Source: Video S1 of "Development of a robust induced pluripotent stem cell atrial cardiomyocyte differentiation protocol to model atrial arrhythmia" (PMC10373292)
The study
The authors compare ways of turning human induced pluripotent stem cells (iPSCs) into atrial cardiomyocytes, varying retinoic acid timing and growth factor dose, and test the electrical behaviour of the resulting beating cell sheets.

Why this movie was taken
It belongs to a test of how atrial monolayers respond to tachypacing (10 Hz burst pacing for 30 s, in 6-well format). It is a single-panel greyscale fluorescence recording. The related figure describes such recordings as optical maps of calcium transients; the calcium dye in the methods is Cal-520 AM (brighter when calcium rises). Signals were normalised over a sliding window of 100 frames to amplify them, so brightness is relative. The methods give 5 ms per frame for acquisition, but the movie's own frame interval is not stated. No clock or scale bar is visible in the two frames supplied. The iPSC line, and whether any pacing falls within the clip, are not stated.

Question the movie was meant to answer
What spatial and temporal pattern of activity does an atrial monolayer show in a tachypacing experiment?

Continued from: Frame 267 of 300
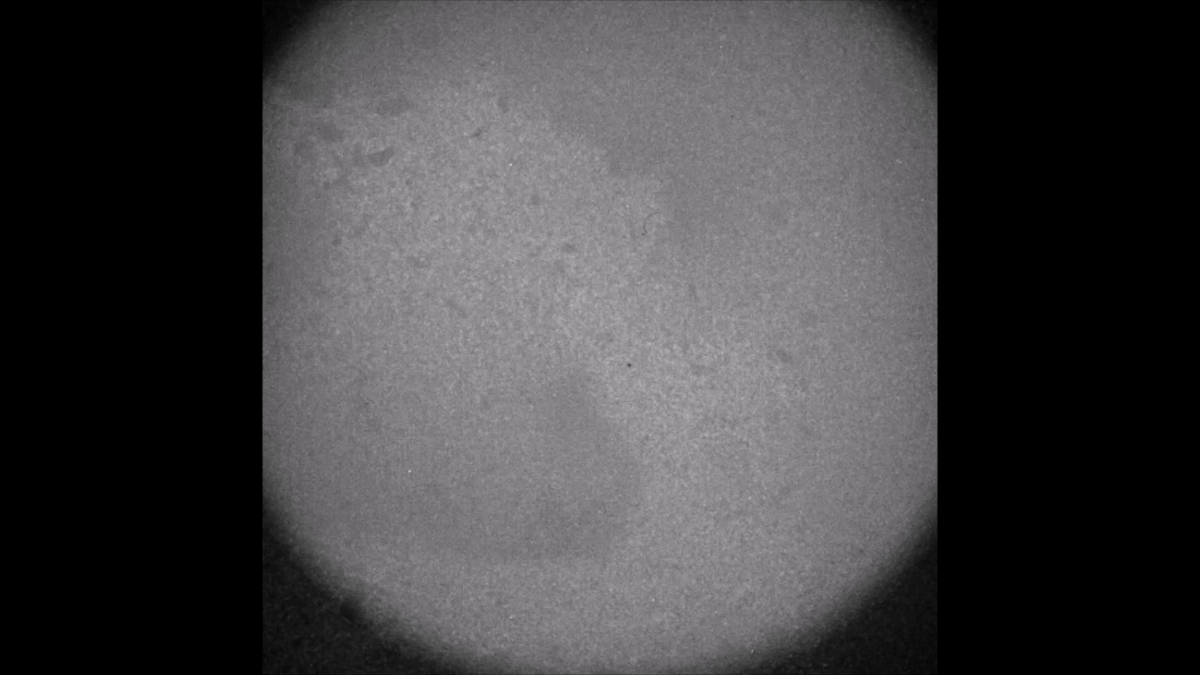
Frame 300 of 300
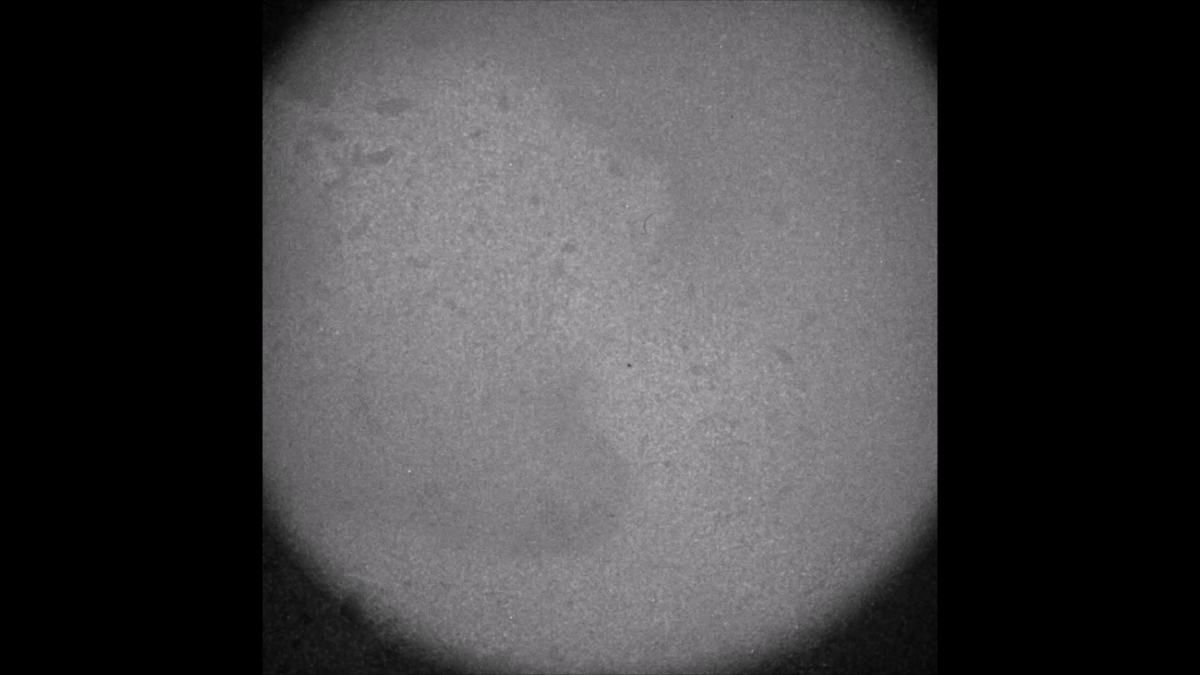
The atrial sheet is still in organised re-entry as the clip ends: three more cycles of 11 frames bring the activation pattern back almost to where it was. In the latest cycle, the bridge between the inner ends fades as one front sweeps into the upper far sheet and the other into the lower near flank. Both then curl clockwise and rejoin by frame 298. Far-margin cells again activate separately before merging, so a source or path outside the view cannot be excluded.

The two rotors have settled at their new sites, with no measurable movement over these last cycles and a spacing of about a quarter of the view's width instead of a third. At the phase matching frame 209 (now frame 297) only a narrow low-calcium strip separates the inner ends, but this is not a return to the old arrangement: neither turning point has gone back. The upper one now lies close to a thin fixed dark line in the sheet, which might hold it there, although that is a guess.

Across about 27 cycles, the sheet shows stable rotation at a constant rate rather than disorder, with one relocation of its pivots. Probably the wavelength, conduction velocity times refractory period, is short enough for two rotors to coexist. Their initiation lies before the clip, so these frames alone cannot show that tachypacing started them.

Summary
Atrial cardiomyocytes in this confluent sheet pass excitation from cell to cell, in cardiac sheets generally through gap junctions. Cal-520 reports the calcium release that follows each action potential, then clearance by SERCA and sodium-calcium exchange.

Broad fronts were already crossing the sheet at frame 1. By frames 4-6 two were turning clockwise, each followed by gradually falling calcium. By frame 12 recovered cells in the near mid-sheet flank had been re-excited, and the facing inner ends had met near the centre. Activation swept once per cycle round each of two turning points, about a third of the view's width apart.

This repeated about every 10.9 frames to frame 300, roughly 27 cycles, without measurable slowing. The turning points stayed put until about frame 170. The upper one then migrated toward the far flank by about a seventh of the view's width, the lower one followed with a smaller shift toward the near flank, and both had settled by about frame 265. Rotation neither stopped nor broke up. Probably conduction was slow enough, and refractoriness short enough, for each front to find recovered tissue.

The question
The movie answers this largely. Spatially, the monolayer shows re-entry around two neighbouring rotors, both clockwise, whose fronts collide between them every cycle. Frames 4-12 show the turning fronts and first re-excitation; frames 59, 209 and 300 show the pattern persisting. Temporally, activity follows one nearly constant rhythm, with no second beat and no fibrillation-like breakup.

The clip does not show how the activity began or what this sheet did beforehand. The authors' companion phase map, with a closely matching pattern, marks the same two pivots and is titled as two stable stationary rotors induced by tachypacing, so the attribution is theirs. In other human stem-cell-derived atrial sheets rapid pacing also induced stable rotors [PMC5509676]. Without a frame interval or scale, rate and conduction velocity remain unknown.

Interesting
1. The two rotors turn the same way and persist together for the whole clip, each once per cycle. That is well supported. Why neither captures or displaces the other is not known; their equal period and the regular collision between them suggest mutual locking. Blocking one pivot locally would show whether the other continues alone.

2. The pivots relocate while the rhythm does not change: the inner ends are fused at frame 187, a strip opens by frame 209 and widens by frame 264, and although it is narrow again at frame 297 the pivots have not gone back. The migration is well supported and argues against firm anchoring at the original sites. The upper pivot settles near a thin fixed dark line, so later anchoring is possible. Voltage mapping, then staining the same cells for connexins and fibroblasts, would test this.

3. Far-margin cells activate two to three frames before the inner far flank, and their front meets the upper arm and feeds the lower rotation. That is clearly visible, but its source is uncertain: a path outside the view, another rotor or a focus. Whole-well mapping would locate it, and local block there would show whether the central rotors depend on it.

